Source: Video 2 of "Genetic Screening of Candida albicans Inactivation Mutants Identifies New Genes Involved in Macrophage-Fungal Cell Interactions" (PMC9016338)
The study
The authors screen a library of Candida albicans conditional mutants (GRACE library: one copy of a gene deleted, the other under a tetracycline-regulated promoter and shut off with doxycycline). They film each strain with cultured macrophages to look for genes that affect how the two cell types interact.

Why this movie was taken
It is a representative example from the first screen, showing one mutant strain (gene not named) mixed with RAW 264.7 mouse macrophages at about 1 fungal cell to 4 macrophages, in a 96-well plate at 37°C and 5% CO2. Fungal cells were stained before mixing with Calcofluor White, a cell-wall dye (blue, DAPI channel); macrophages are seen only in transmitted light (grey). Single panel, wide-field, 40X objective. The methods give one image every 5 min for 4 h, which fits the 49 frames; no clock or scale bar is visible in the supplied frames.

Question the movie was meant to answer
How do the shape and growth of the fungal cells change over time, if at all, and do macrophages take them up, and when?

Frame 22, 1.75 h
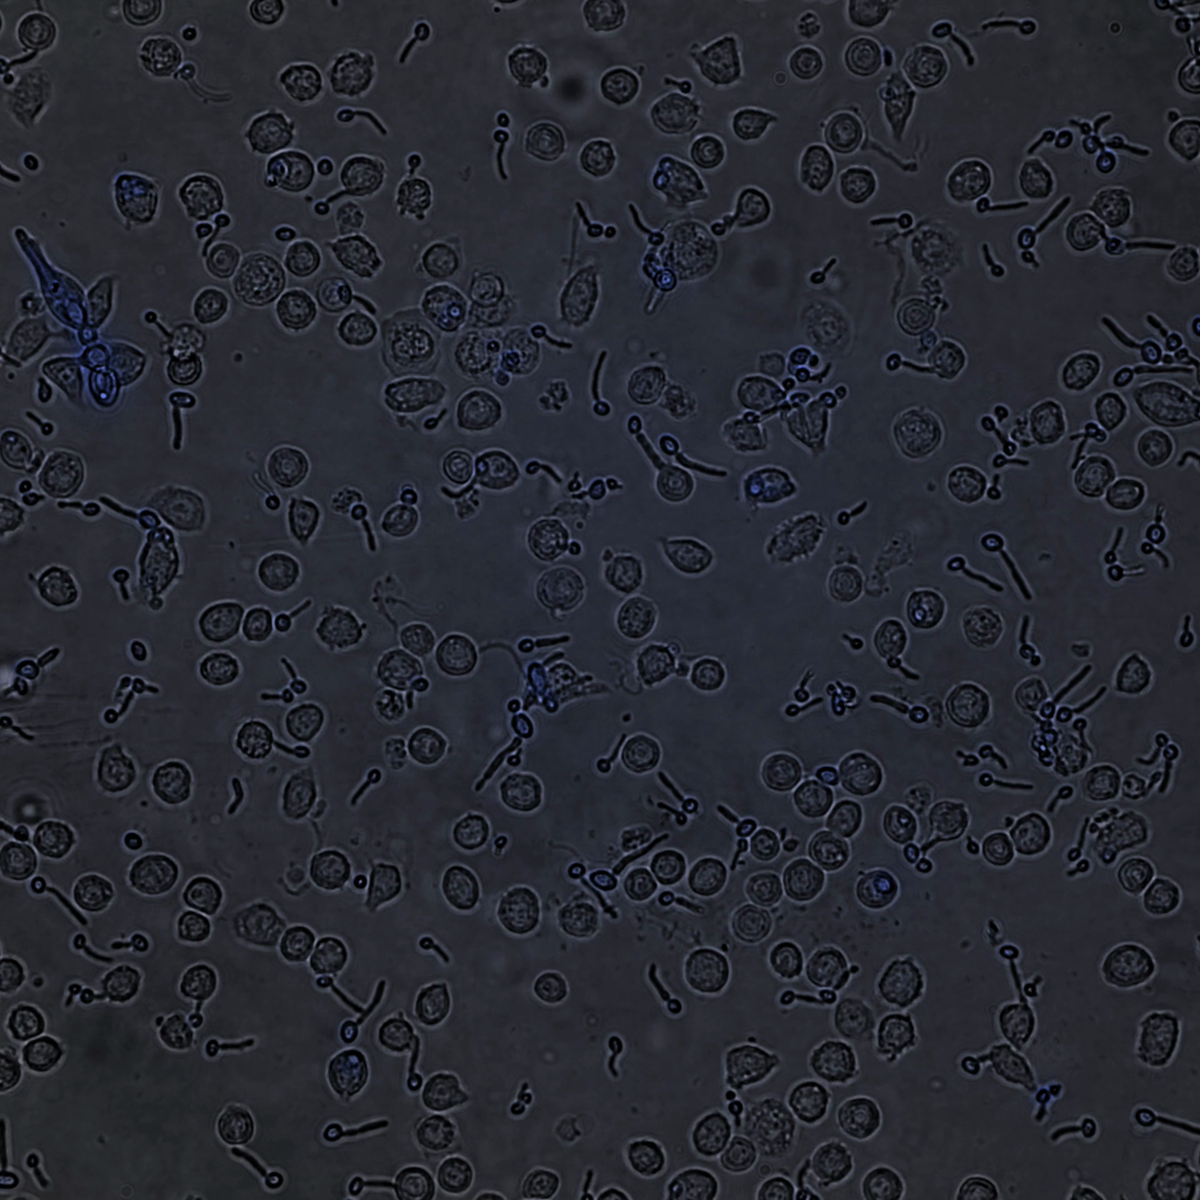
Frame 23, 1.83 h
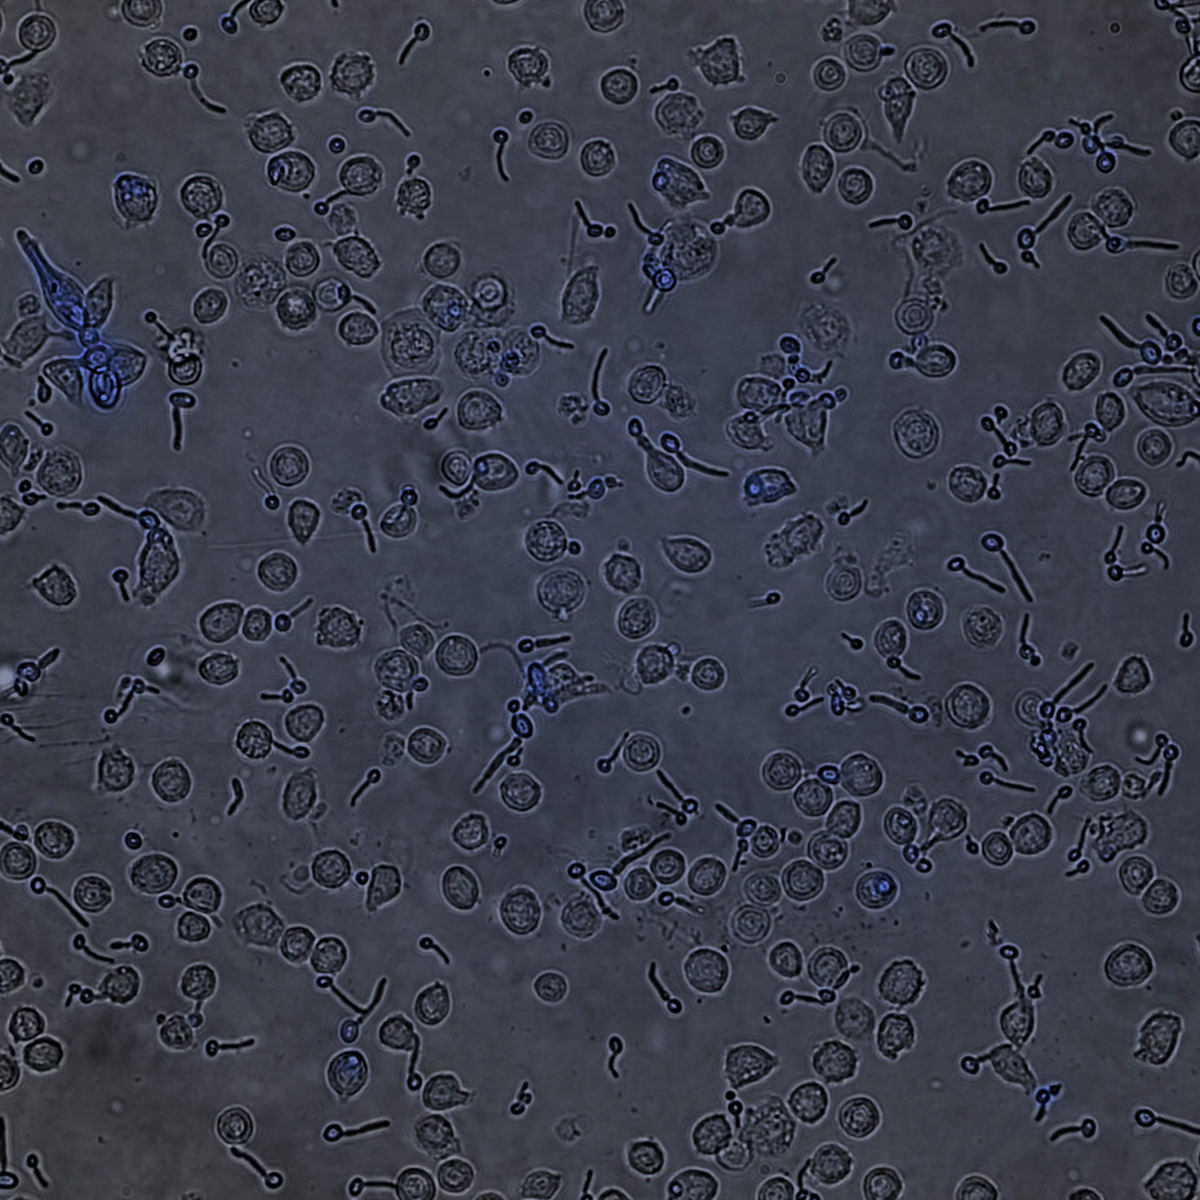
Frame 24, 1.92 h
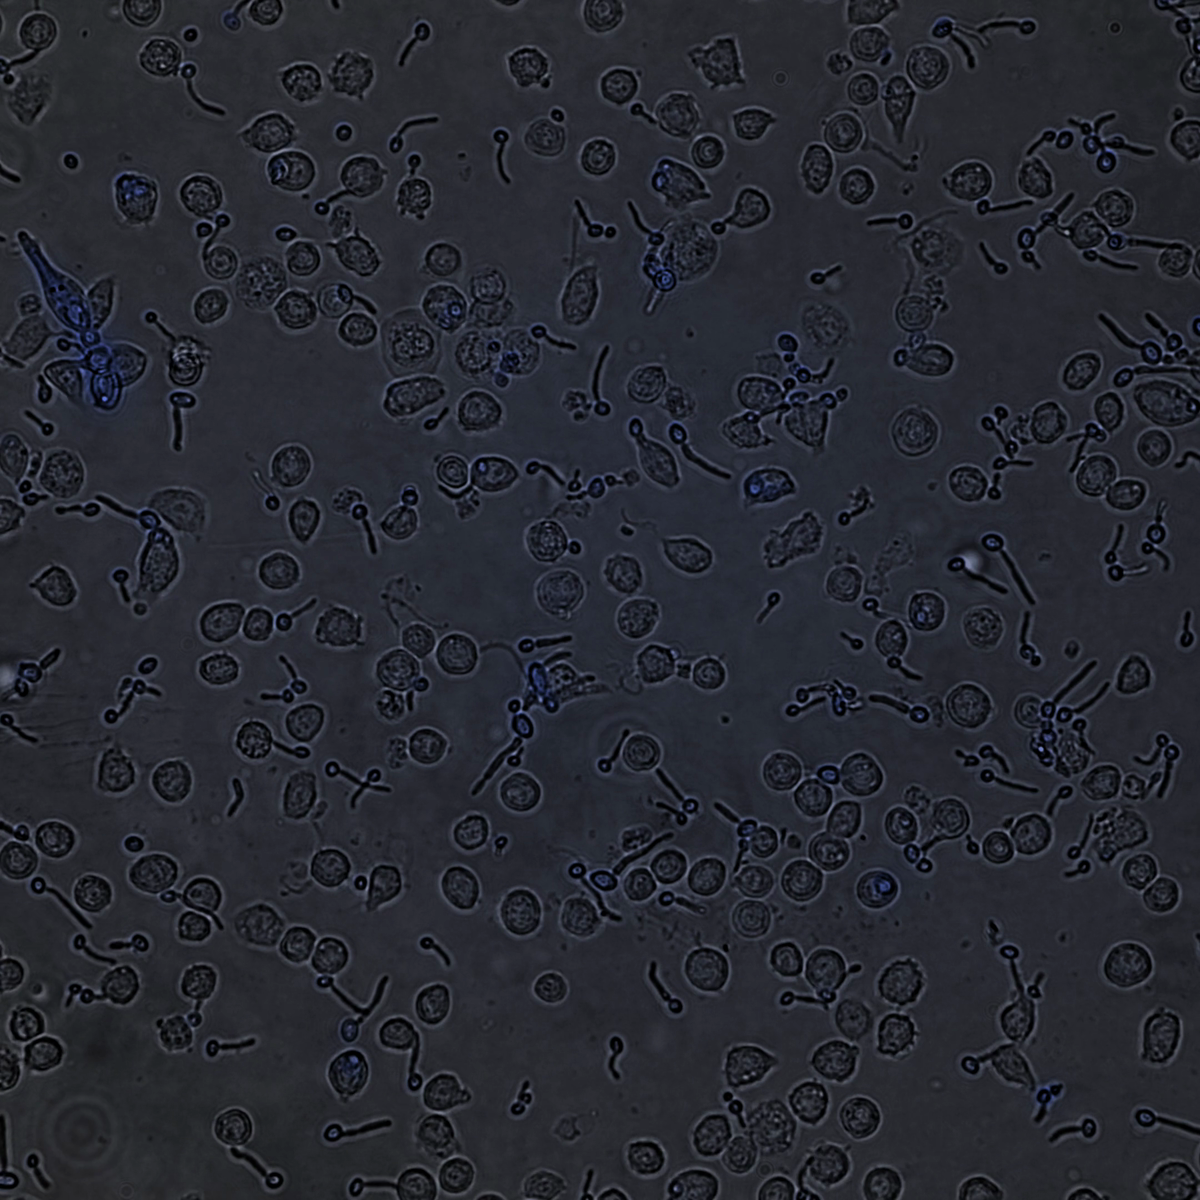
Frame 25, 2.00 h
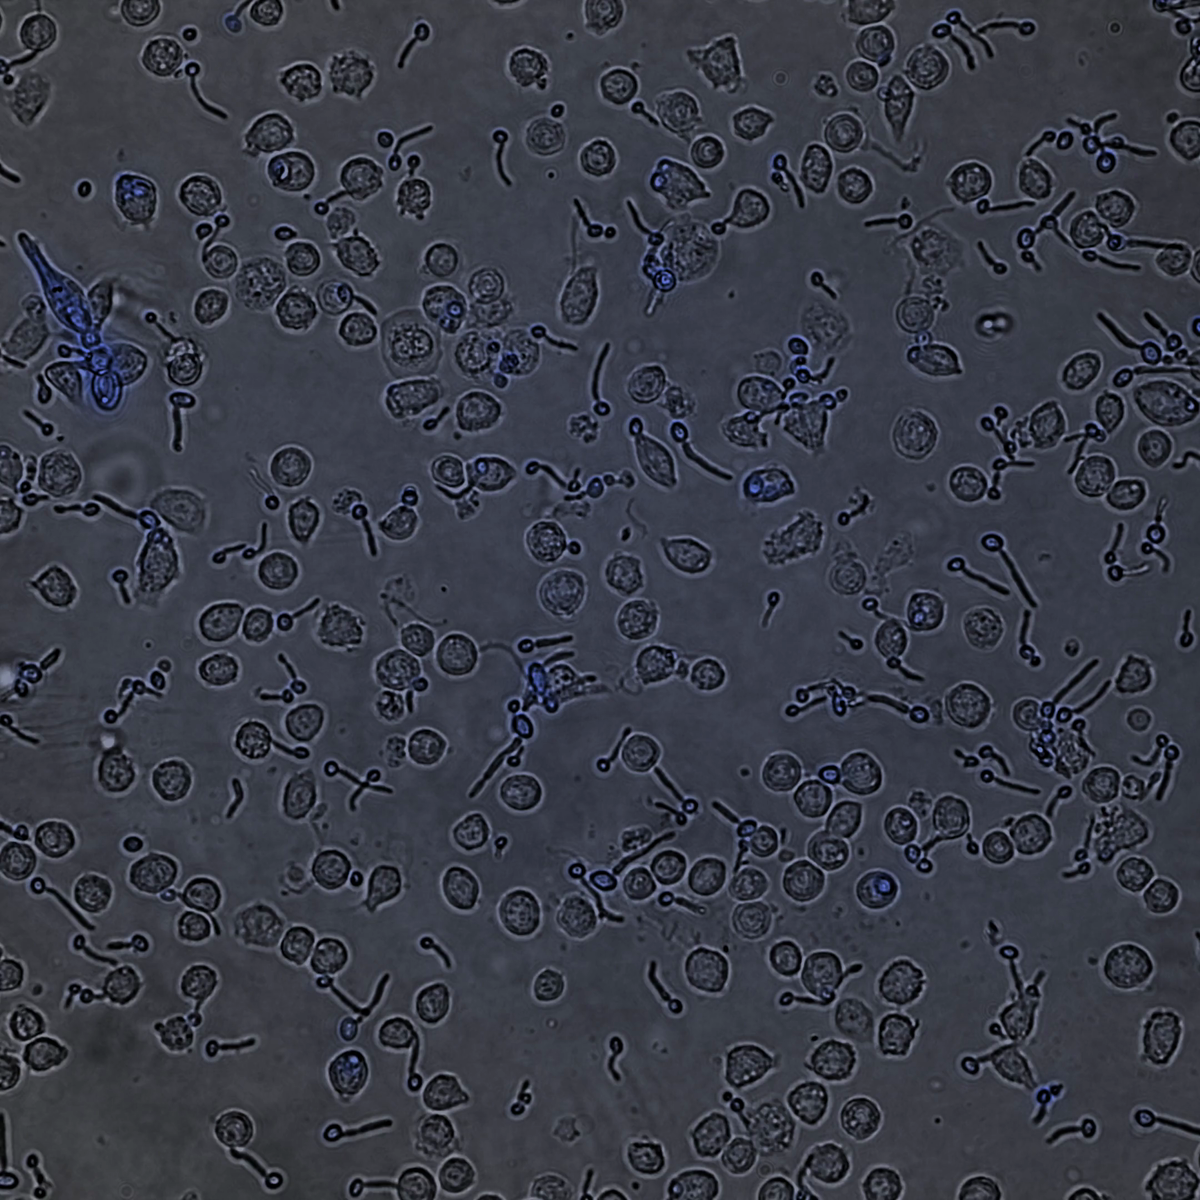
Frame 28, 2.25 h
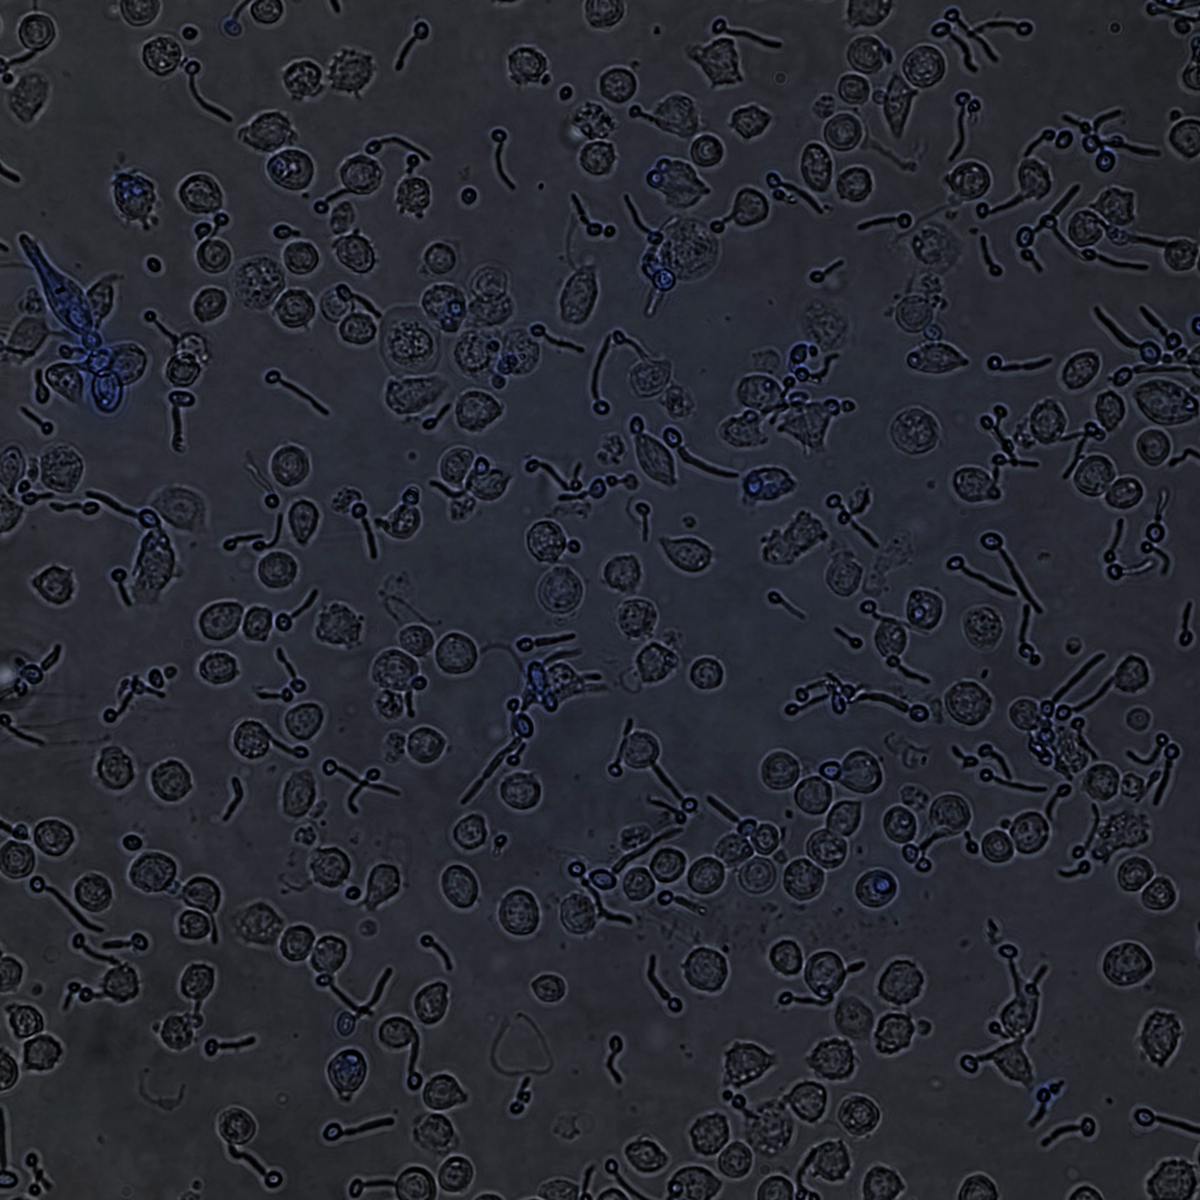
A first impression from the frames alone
Possible second hypha crossing a macrophage, about two hours before that macrophage contracts abruptly. Seen: from about 1.75 h a short dark rod projects from the side of this macrophage opposite the fungal mother cell. It is clear at 2.17-3.08 h and still there at 3.42 h. Between 3.58 and 3.83 h the macrophage shrinks into a compact, granular, bright body. Notes 18-20 mention no second outgrowth, and note 19 describes only the contraction. Inference: a partly enclosed hypha may cross the cell or push its far membrane outward, and the cell tolerates this for about two hours before sudden contraction. A delay between outgrowth and collapse would fit tension or membrane damage that builds up and then fails at a threshold. A separate fungal cell touching the far side is the main alternative.

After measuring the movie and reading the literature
Half-eaten fungus stops growing; macrophage later collapses
The rod sticking out of this one macrophage belongs to a second fungal cell whose round body the macrophage appears to have swallowed; its exposed tip nearly stopped growing at that time, and the macrophage collapsed about an hour and a half later, as did three picked macrophages with no visible hypha across them.

What is missing comes first. No marker in this movie shows membrane, viability or depth, I have no blind count of collapsing macrophages, and the full sequence is seen in one cell.

The macrophage near x826, y970 does have a dark rod on its right side and does collapse late. At frame 10-11 a separate yeast settles beside it. By frame 12 that yeast has a short tube along the macrophage flank, and the tip clears the outline at frames 20-21. Only between frames 23 and 29 does the yeast body come inside the outline, with its blue label. The lower-side fungal cell arrives at frame 17, after the tube exists, so the rod is not its branch. In this 2D view the tube grew past the cell before uptake and was not seen pushing the far membrane outward.

The clearest result is growth. The tip advanced about 2 px per frame before uptake and 0.03 px per frame over frames 28-44, with perhaps 1-3 px more in frames 45-49. Six of eight free tubes could be tracked, at 0.74-2.80 px per frame; one slowed without a macrophage. Of three partly covered fungi followed, only this one nearly stopped. That uptake caused the arrest is therefore inference. The pale centre of the rod was judged by eye and may be optical.

Collapse falls between frames 46 and 47: the texture index rose from 1.59 to 1.94 and then 2.24. Radius fell too, but is noisy, reading 15.5 px at frames 35-36 without collapse.

A slow build-up of tension is weakly supported. A rod that has almost stopped adds little push. Among six hand-picked macrophages with hyphae across or touching them, two collapsed (this one and 945,810) and four stayed smooth; three without a visible crossing hypha collapsed. The case at 945,810 counts for the first reader's idea, and without denominators the comparison cannot settle it; my automatic detector failed its positive control. Several collapses fall in frames 42-48, near a defocused frame and a dark band, so field-wide stress remains open. The other hypha, still extending along the flank, is another possible trigger.

No repeat was found at ten sites in two other movies, many of them hard to follow. The source paper counts uptake and mentions pyroptosis and escape; I found no description of this event. The nearest paper reports partly internalised hyphae growing at about half speed, another reports complete arrest of an internalised fungus, and an exposed hypha after yeast uptake was filmed in 2012, still growing. What is left is one exposed tip that nearly stopped: a modest new case of known biology.

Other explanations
1) Tension from a crossing hypha builds for two hours and then fails (first reader). For: order of events; and 945,810, which has hyphae against it and a small spike at its top in frames 44-47, also turns granular by frame 49. Against: the rod barely lengthens for the last 1.5 h or more; of 6 hand-picked macrophages with hyphae across or touching, 2 collapsed (target, 945,810) and 4 did not (635,745; 1020,830; 765,487; 970,700); 3 without a visible crossing hypha collapsed (845,822; 745,120; 665,560). 650,655 also contracted but has an unclear object touching it. These are picked cells with no full denominator, so no rate can be compared. About 0.12.
2) The other hypha triggers collapse. For: it keeps extending along the flank and its tip shows beside the rod at frame 47. Against: in this 2D view it seems to run mainly outside. About 0.2.
3) Late stress of the field, or ordinary regulated death unrelated to either hypha. For: several collapses in frames 42-48, with a dark band and a focus jump at frame 45. Against: the touching neighbour does not collapse. About 0.35.
4) Rod is a branch of the lower-side hypha. Excluded: the rod's tube exists at frame 12, the lower cell arrives at frame 17.
5) Arrest only apparent, tip growing upward. About 0.1; the rod tip stays sharp while out-of-plane hyphae elsewhere look bright and blurred.
6) Yeast body lies over or under the macrophage rather than inside. About 0.15; no 3D data.
7) The tip stopped for reasons unrelated to uptake. About 0.3; one free tube slowed too.

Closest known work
PMC5897098 (opened at passages), nearest: RAW-Dectin1 macrophages partly internalise C. albicans hyphae, which then grow at 0.11 against 0.198 micrometres/min for neighbours not in contact. Same: partial uptake with slowed growth. Differs: about half speed there, near zero in this one cell.
PMC11482207 (opened at passages): an internalised fungal cell became permeable with complete growth arrest and a change in refractive index. Same: full arrest. Differs: no exposed tip in the passages read.
PMC3430864 (opened in full): yeast engulfed with the hypha left exposed and no macrophage lysis; the hypha kept growing. Same geometry, opposite growth result. It also films rupture by expanding hyphae.
PMC8053999 (opened at passages): internalised hyphae grow more slowly, folded ones more so.
PMC4072798 (search opening only): lysis is not simply physical rupture. PMC4888881 (one passage): escape by lysis; not this geometry.
Left as new: only that the exposed tip nearly stopped, in one cell.

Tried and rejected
Automatic ranking of sudden texture steps to count all collapses: dominated by settling yeasts, and the top 24 missed the known collapse, so it failed its positive control and gives no rate. Whole-cell frame correlation: swamped by field-wide changes from frame 43. Radius fit of control cell 845,822: the first fit fell from 18.0 to 15.5 px over frames 43-49, the second showed no lasting shrinkage, so its collapse is judged by eye, across the defocused frame 45. First tip tracker caught neighbouring objects; the second failed on lines free8 and free9. Search for a repeat of the arrest: 330,300 kept growing to about frame 38 and 820,440 kept lengthening. A blind count of collapse with and without hyphae is the missing test; it was not done.

